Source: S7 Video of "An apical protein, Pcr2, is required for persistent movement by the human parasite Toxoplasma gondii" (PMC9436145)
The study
The authors delete the gene for a previously uncharacterized protein, Pcr2, in the parasite Toxoplasma gondii and test what this does to the steps of its infection cycle, including motility.

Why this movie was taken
It displays the tracks of extracellular parasites placed in 50% Matrigel, a host-cell-free 3-D gel, at 37°C. Columns, left to right: WT (RHΔhxΔku80 parental), Δpcr2 (knockout), Comp (knockout with mEmeraldFP-Pcr2 reintroduced). Imaging is label-free DIC, so grey levels report no fluorescent marker. Each time point is a projection of a 41-section stack (1 µm spacing), about 1.6 s apart. The bottom row was made with a "Trail movie" function, which displays parasite tracks; bright marks there can be past as well as current positions. The top row appears to be a still reference image of compressed time frames, with coloured hand-drawn traces and arrows added by the authors to selected tracks; these are not parasite structures. Scale bar 20 µm. No clock is printed; the exact time covered is unsure.

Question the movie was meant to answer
How do parasites of the three lines move through the gel over time, and do their tracks differ?

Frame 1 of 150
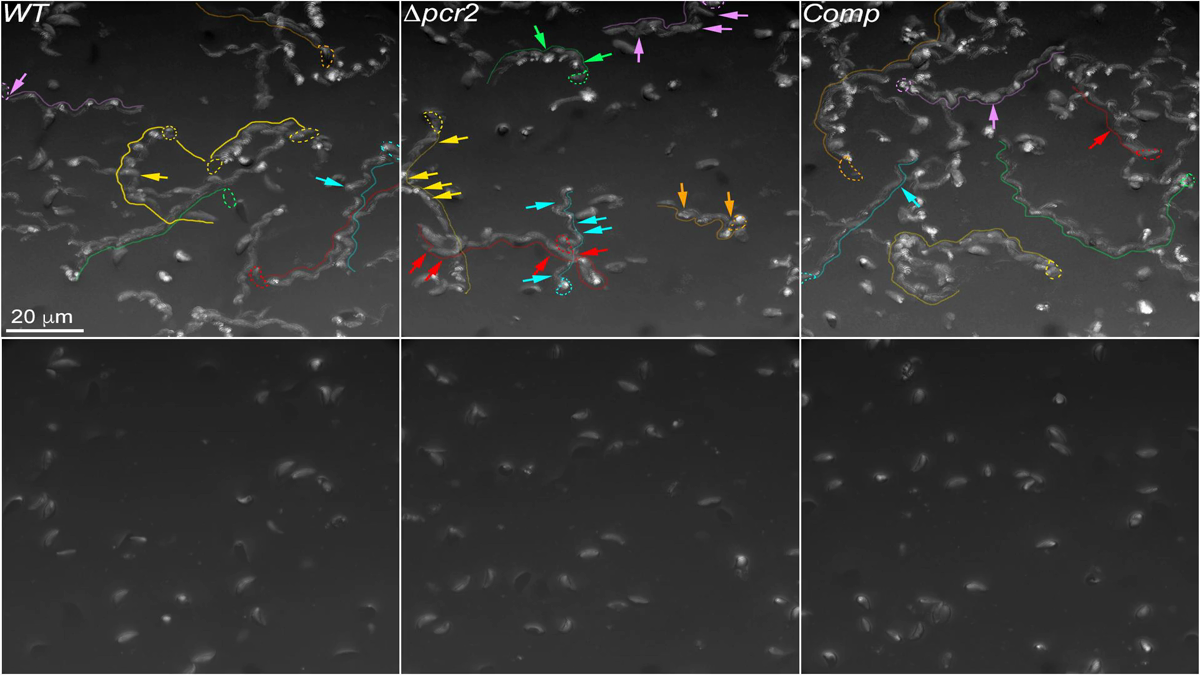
These cells are extracellular Toxoplasma tachyzoites, crescent-shaped parasites that must glide to leave, reach and enter host cells. They have no locomotory cilia or crawling protrusions. From other work, calcium signalling triggers micronemes to secrete adhesins at the apical end. Myosin A, anchored in the pellicle, then drives actin filaments and their linked adhesins rearward, pushing the cell forward. Formin at the apical tip, in the preconoidal region, nucleates that actin, and Pcr2's name hints that it may reside there. The curved, chiral microtubule cortex probably helps turn this thrust into the corkscrew path known from 3-D gels. Matrigel supplies something to grip without host cells, so the test isolates motility: does losing Pcr2 change starting, sustaining or steering movement, and does restoring it rescue the cell?

At the start, parasites of all three lines lie scattered as separate, mostly single crescents at roughly similar density, with no trails yet. The knockout cells keep an ordinary outline, so no gross shape defect is evident, but one time point cannot show who is motile. The authors' reference panels, which summarise later movement, already show long undulating paths in WT and Comp; selected knockout paths look generally shorter, with more arrows, perhaps marking interruptions.

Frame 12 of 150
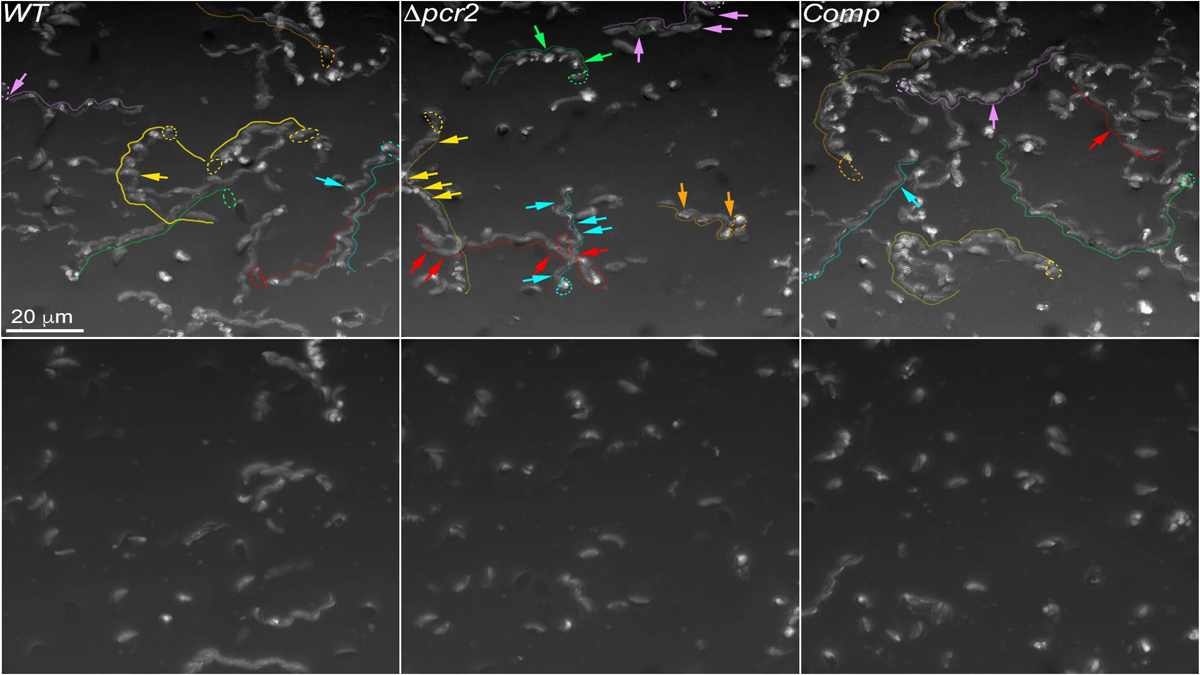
Some parasites are now gliding, and WT is ahead. Several WT cells leave trails within the first few time points, and one at the lower edge of the field extends steadily into a wavy path of just over 30 µm. At about 1.6 s per time point, that is nearly 2 µm/s, which fits sustained myosin-driven traction on the gel. The regular undulation fits the corkscrew path, with the cell turning as it advances.

Comp is already intermediate. One Comp parasite glides in from the left edge almost at once and covers about 20 µm, and a few others start shorter runs, so new trail covers more than twice the area it does in Δpcr2. Most Δpcr2 cells hold position. One in the upper part of the field advances about 7 µm and stops, and one in the lower part begins a short wavy trail only late in the interval. The knockout can therefore engage its motor and produce brief forward thrust, so the machinery is not abolished. Whether it can keep thrust going is still open, since few cells have moved.

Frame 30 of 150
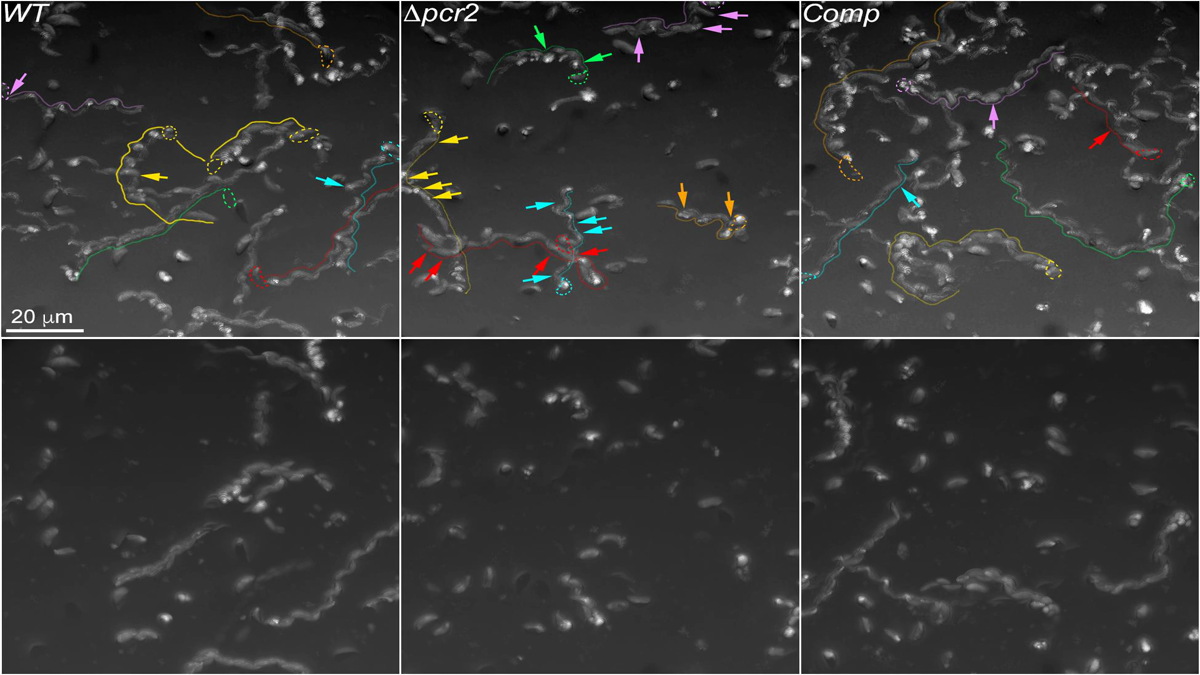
Comp parasites have now caught up with WT, while Δpcr2 cells move in steps. Several Comp cells glide at different times. One near the right edge travels about 30 µm in roughly 30 s and bends partway, and two in the lower part of the field lay down wavy paths of about 20–30 µm. WT cells add two more long, undulating paths, whereas the earlier lower-edge path barely lengthens after its cell comes to rest at the border of the field, so WT runs also end.

More Δpcr2 cells become active too, but each adds only about 5–10 µm before stopping. The cell drawing the short arc in the upper part of the field advances twice, with a halt of 10 s or more before each advance or after it, and a cell near the left edge moves about 9 µm and then rests. Restoring Pcr2 thus appears to restore long runs, linking the defect to its loss. The knockout can start moving but seems poor at sustaining it. Pcr2 probably helps keep actin-myosin thrust continuous, although these tracks cannot separate faltering actin supply from faltering adhesin secretion or motor control.

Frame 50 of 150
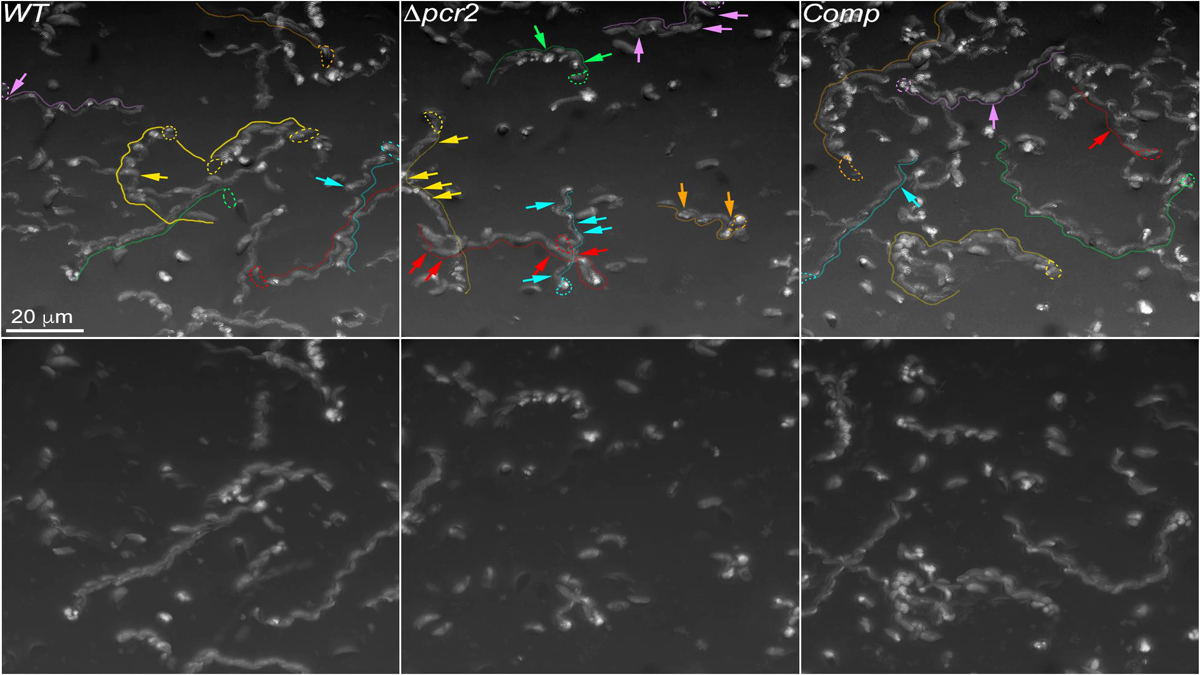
Δpcr2 parasites stop and restart repeatedly. The upper arc more than doubles, to a path of about 30 µm, but its cell needs some 75 s from the start of the movie because it halts several times on the way; it then sinks out of the imaged depth, which ends the trail. Another knockout, at the left edge of its field, adds about 15 µm in one burst and rests again, while most neighbours barely shift. Forward thrust seems to falter and re-engage, as if Pcr2 helps keep the motor engaged rather than being needed to switch it on.

The Comp cell that began near the right edge keeps going without a full stop, adding about 30 µm at close to 1 µm/s. Another Comp cell makes a wavy run of 15–20 µm and then rests, so restored runs are finite too. In the lower part of the field, two more Comp cells glide in curves past a group of resting parasites, and their overlapping trails pile into a tight cluster. In WT, one long path lengthens further. The lines now differ in how often runs are interrupted, not in whether cells can move.

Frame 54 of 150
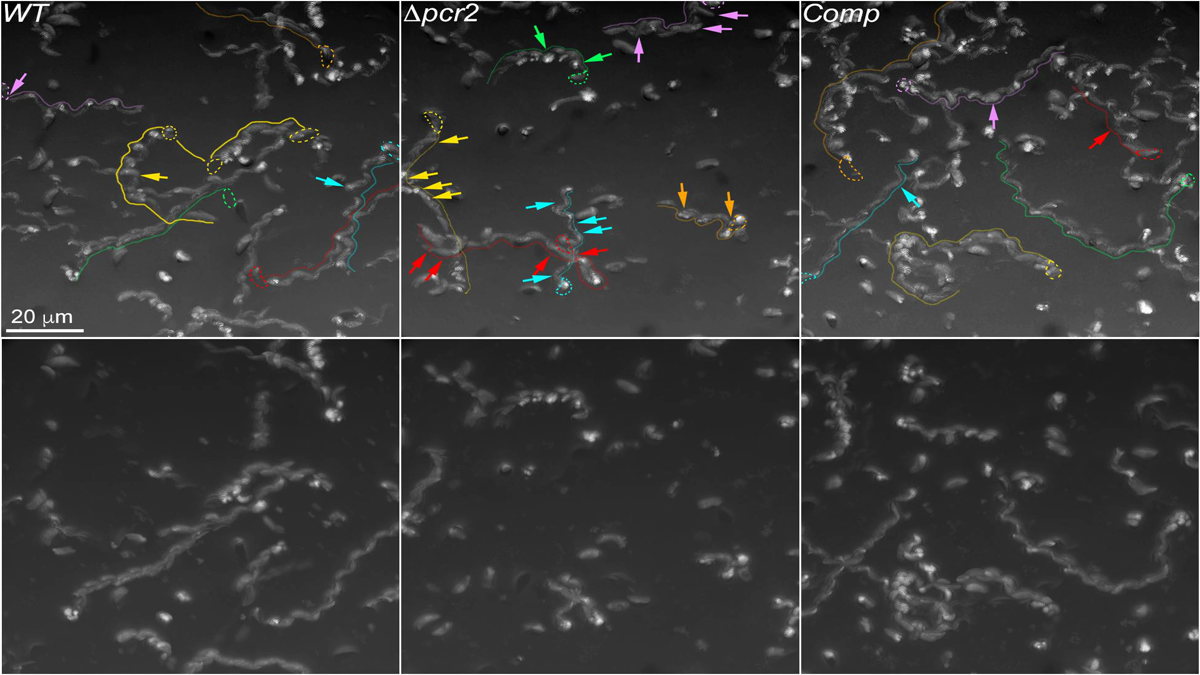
Sustained thrust again stands out in the Comp line. The parasite with the long bowed track advances about 8 µm in roughly 6 s, slightly faster than its previous stretch, and its outline changes from a side-on crescent to a compact end-on shape and back, as expected if the cell turns while its motor pushes. Continued travel at that pace implies that adhesins are still gripping the gel while actin-myosin flow carries them rearward.

Other Comp cells move without going far: one above the cluster hooks round by a few micrometres, and another, near the upper right, bends into a tighter arc. A further curved cell appears at the right edge, having either glided into the field or risen into the imaged depth.

Δpcr2 cells advance little. The one toward the right of its field moves about 5 µm while rolling through the same sequence of outlines, so a knockout in motion can still turn as it goes. WT tracks hardly lengthen. Such a short quiet spell in WT shows that inactivity alone does not mark the mutant; frequent interruption of runs may.

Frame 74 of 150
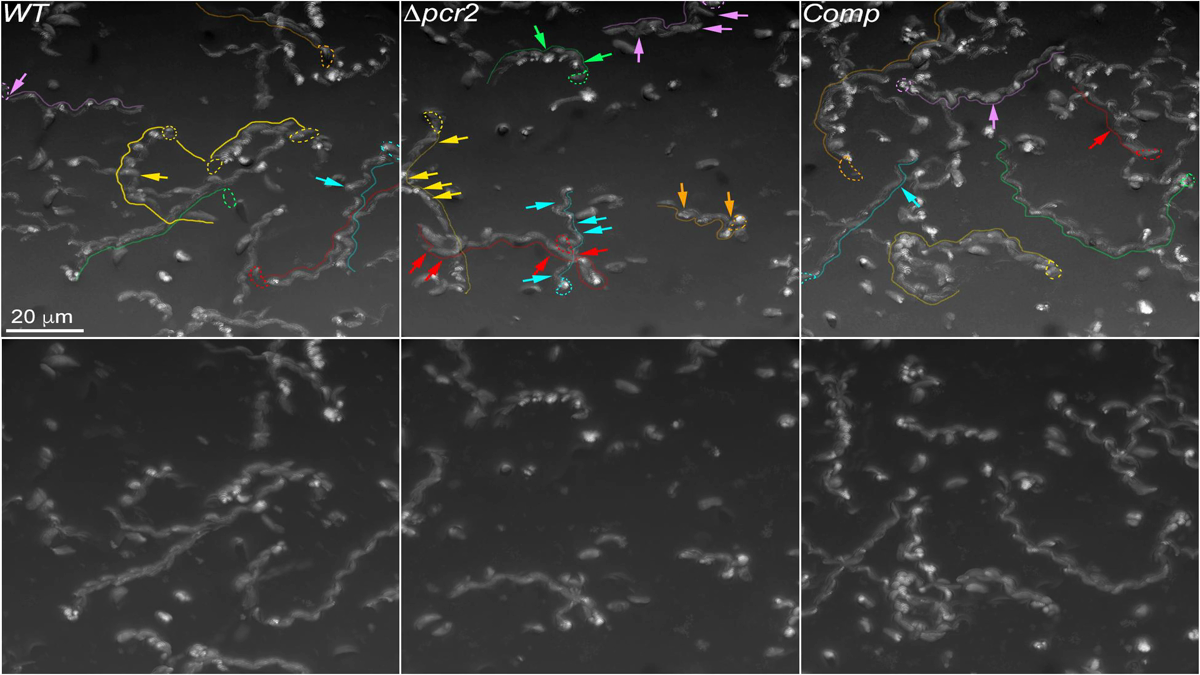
A Δpcr2 parasite makes the knockout's longest advance so far, but in two bursts. From the small cluster in the lower half of its field, this cell glides about 8 µm, stands still for some 10 s, then covers about 17 µm in roughly 12 s. Within bursts it reaches 1–1.5 µm/s, close to normal, and its path still undulates, so steering and traction are probably largely intact. The full stop between them suggests that thrust is switched off or uncoupled for seconds and then re-engaged. The knockout toward the right halts after about 15 µm in all, and most neighbours remain in place.

Comp is the most active line here. At the upper right, several restored parasites weave a mesh of winding paths. One enters from the top and crosses about 25 µm in roughly 15 s, and another winds inward across the mesh before resting. Another Comp cell extends upward from the cluster in the lower part of the field. WT regains activity too, adding a curved path of about 25 µm near mid-field and lengthening trails at the lower edge, so its quiet spell was only a pause.

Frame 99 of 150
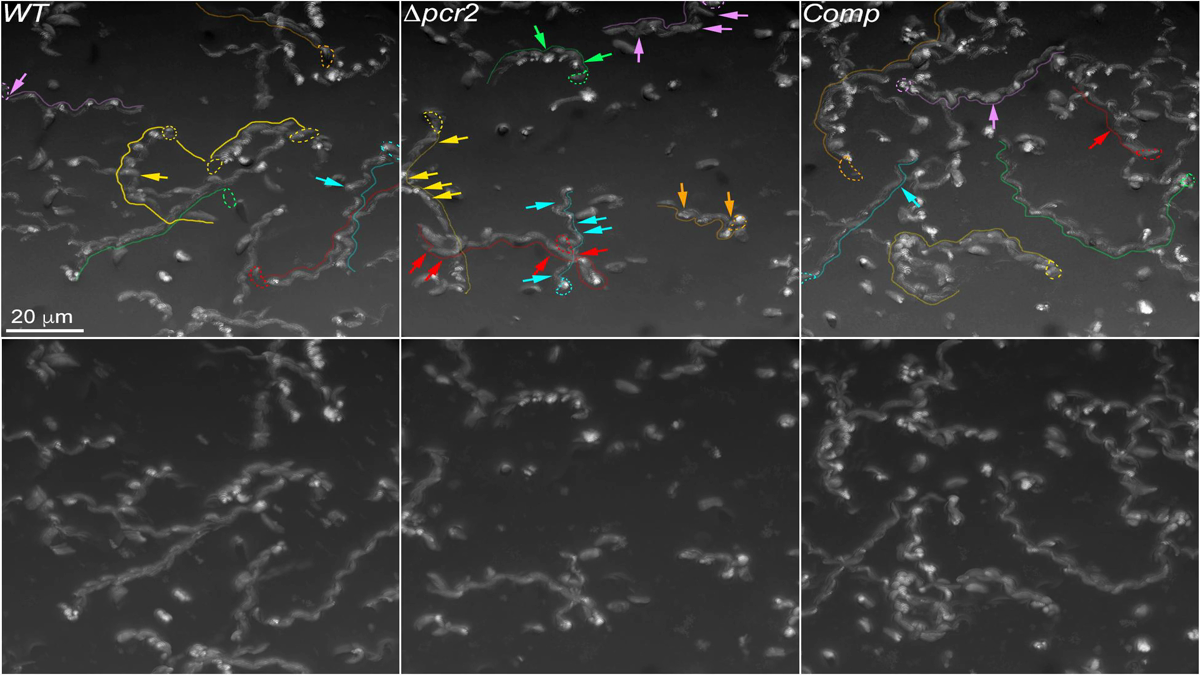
A restored parasite now shows what uninterrupted thrust looks like. Over roughly 40 s, one Comp cell leaves the tangled paths near the left of its field, crosses toward the centre, turns sharply upward and reaches the top edge. It covers about 60 µm at around 1.5 µm/s without stopping; the untrailed view of the same cells (S6 Video) confirms that it is a single parasite. A second Comp cell rises into the imaged depth beside its path and moves through the centre. WT cells also start afresh, with an undulating run of nearly 30 µm entering from the left.

Δpcr2 cells add only short steps. The cell behind the earlier two-burst run stays put for some 30 s, then hooks round by about 6 µm. Its former neighbour in the cluster waits more than 20 s, steps upward, stops and steps again, and the left-edge cell adds about 6 µm between long rests. A motor that can reach normal speed but rarely stays productive fits intermittent coupling of actin-myosin force to the gel, perhaps through unsteady apical actin production or adhesin supply; DIC cannot tell which.

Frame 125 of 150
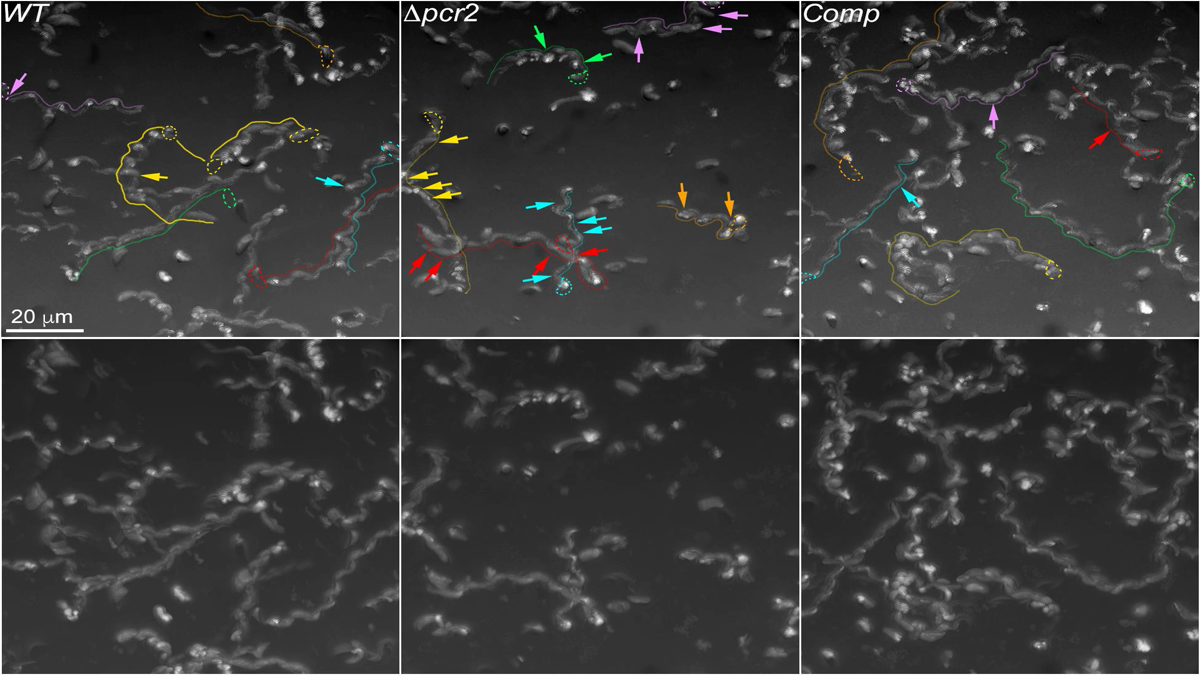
Restored parasites keep starting new productive runs, and one shows that they can also rest for a long time. One Comp cell glides from the central tangle toward the cells below, covers about 20 µm in roughly 25 s, then stops beside a resting neighbour. Near the end, a clear crescent leads a fresh rightward extension of about 10 µm in some 6 s. It is the cell that made a wavy run early in the movie and then lay still for nearly 2 min, so pausing is not unique to the knockout. Once it restarts it moves at over 1 µm/s, so adhesin grip and actin-myosin flow are probably well coupled again.

WT cells add more modest lengths, mainly in the left half of their field, and one near the right edge rests for about 25 s before moving again. Δpcr2 cells make only small steps of 5–8 µm around the lower cluster and near the top, and the left-edge cell begins to move again only at the end after nearly a minute at rest. Fewer Comp cells are gliding than earlier, but the runs that do start are still fast. The contrast is therefore in how far a cell goes between stops. Cell-to-cell differences in microneme secretion or calcium signalling could contribute.

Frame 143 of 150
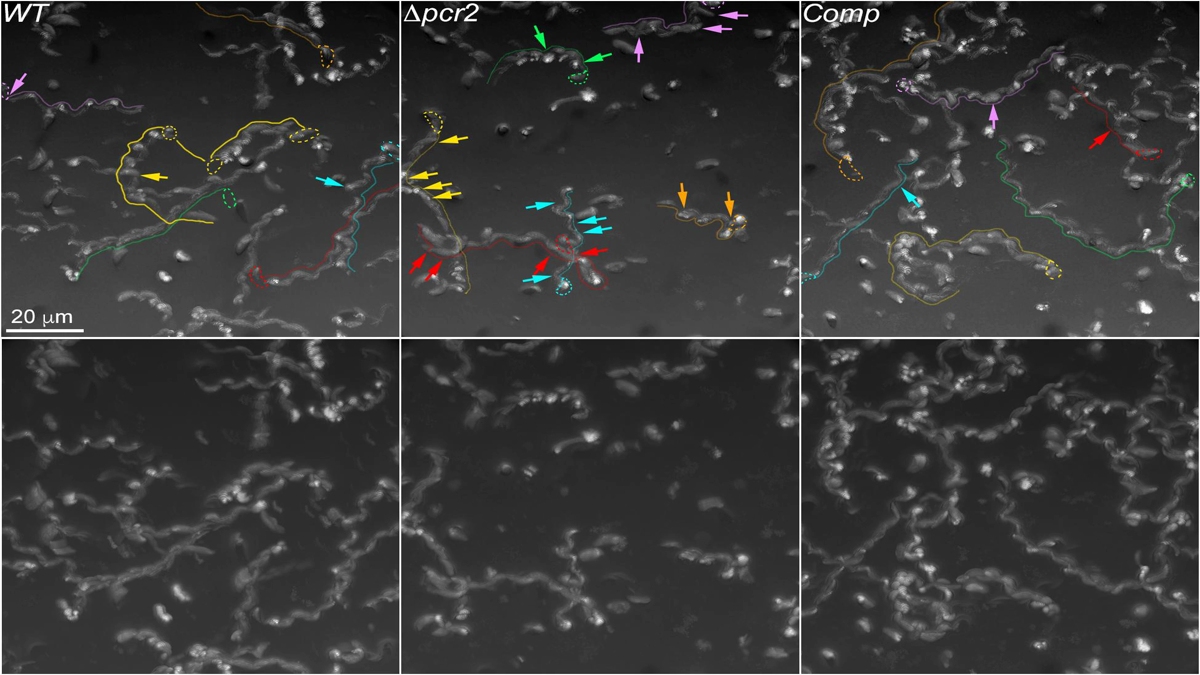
A Δpcr2 parasite now makes one of the knockout's longer late advances, again in steps. The left-edge cell, which had just restarted, travels about 20 µm across the end of the older lower trail in roughly 29 s, with clear halts along the way. Other knockouts add short paths near the top and right edge of their field, and most stay put. Loss of Pcr2 thus still allows repeated re-engagement of the motor late in the movie.

The Comp cell heading rightward from the central tangle adds more than 10 µm in 5–10 s, then its trail ends near the upper-right mesh because the cell passes out of the imaged depth. Another restored cell enters at the lower right edge, runs at least 15 µm in about 16 s and fades from the imaged depth in the same way, so trail ends do not always mean stops. WT cells add mostly modest lengths; one near the right edge winds about 18 µm in 29 s and then slows.

The lines differ only weakly in this interval. Across the movie, the repeated long runs with few stops in WT and Comp still favour Pcr2 supporting persistent motor output, probably by keeping actin-myosin force coupled to gripping adhesins; DIC leaves the molecular step unresolved.

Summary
Toxoplasma tachyzoites glide without cilia. From other work, formin-made actin filaments and their linked adhesins are carried rearward in the pellicle by myosins H and A, pushing the cell forward (PMC6372287). Times here assume 1.6 s per time point. All three lines began as scattered crescents of ordinary outline. By about 18 s (frame 12), WT cells were laying down wavy paths at up to nearly 2 µm/s, and by about 46 s (frame 30) Comp cells had caught up. Most Δpcr2 cells stayed put; the active ones moved in steps of about 5–17 µm separated by rests of roughly 10 s to a minute. Between frames 54 and 74, one knockout advanced about 25 µm in two near-normal-speed bursts around a 10 s stop. Between frames 74 and 99, one Comp cell covered about 60 µm without stopping. By frame 143 (about 227 s) WT and Comp trails formed networks, while the area newly covered by Δpcr2 trails was less than half that of either line. Without Pcr2, cells can engage the motor but seldom keep it productive, so Pcr2 probably supports persistent thrust.

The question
Partly, with a clear qualitative answer: the tracks differ. Motile WT and Comp parasites often glide along long, undulating paths with few stops, whereas most Δpcr2 parasites remain in place or move stop-and-go. Frames 30, 54, 99 and 143 show the trails best; the untrailed view of the same cells (S6 Video) shows the stops. The rescue in Comp ties the defect to loss of Pcr2. Knockouts restart repeatedly and reach near-normal speed within bursts, so motility is impaired, not abolished. Pauses are not unique to them: one Comp cell rested for nearly 2 min before a fast run. The movie shows one field per line, crossing trails hide identities, and cells leave the imaged depth. It cannot by itself give reliable motile fractions or pause statistics, nor the molecular step that fails.

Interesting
1. The beads on the upper Δpcr2 arc (frame 54) are not a simple record of pauses. The cell did halt several times along this path, but it looks bright chiefly when turned end-on, and at least one halt occurred side-on and dim. Confidence is moderate to high for the pauses, low for reading them from beads. Test: track single cells in 3-D and compare dwell times, alongside an actin reporter to see whether pauses coincide with lost actin flow.

2. Knockout paths still undulate within bursts, and a moving knockout still rolls (frames 50–74). Pcr2 may therefore be dispensable for helical steering, which could instead depend on the chiral microtubule cortex. Confidence is moderate, from very few runs. Test: measure helix pitch, handedness and speed during uninterrupted movement in all lines.

3. The paths radiating from the lower Δpcr2 cluster (frames 12–125) come mainly from two cells that met there and left separately: one made the leftward two-burst advance, the other climbed in steps with rests of 20 s or more. Each set off in a new direction after stopping, so re-engagement may not restore the previous heading. Confidence is moderate. Test: sparse labelling with an apical marker to follow polarity through each stop, with a calcium reporter to ask whether restarts follow a new calcium rise.

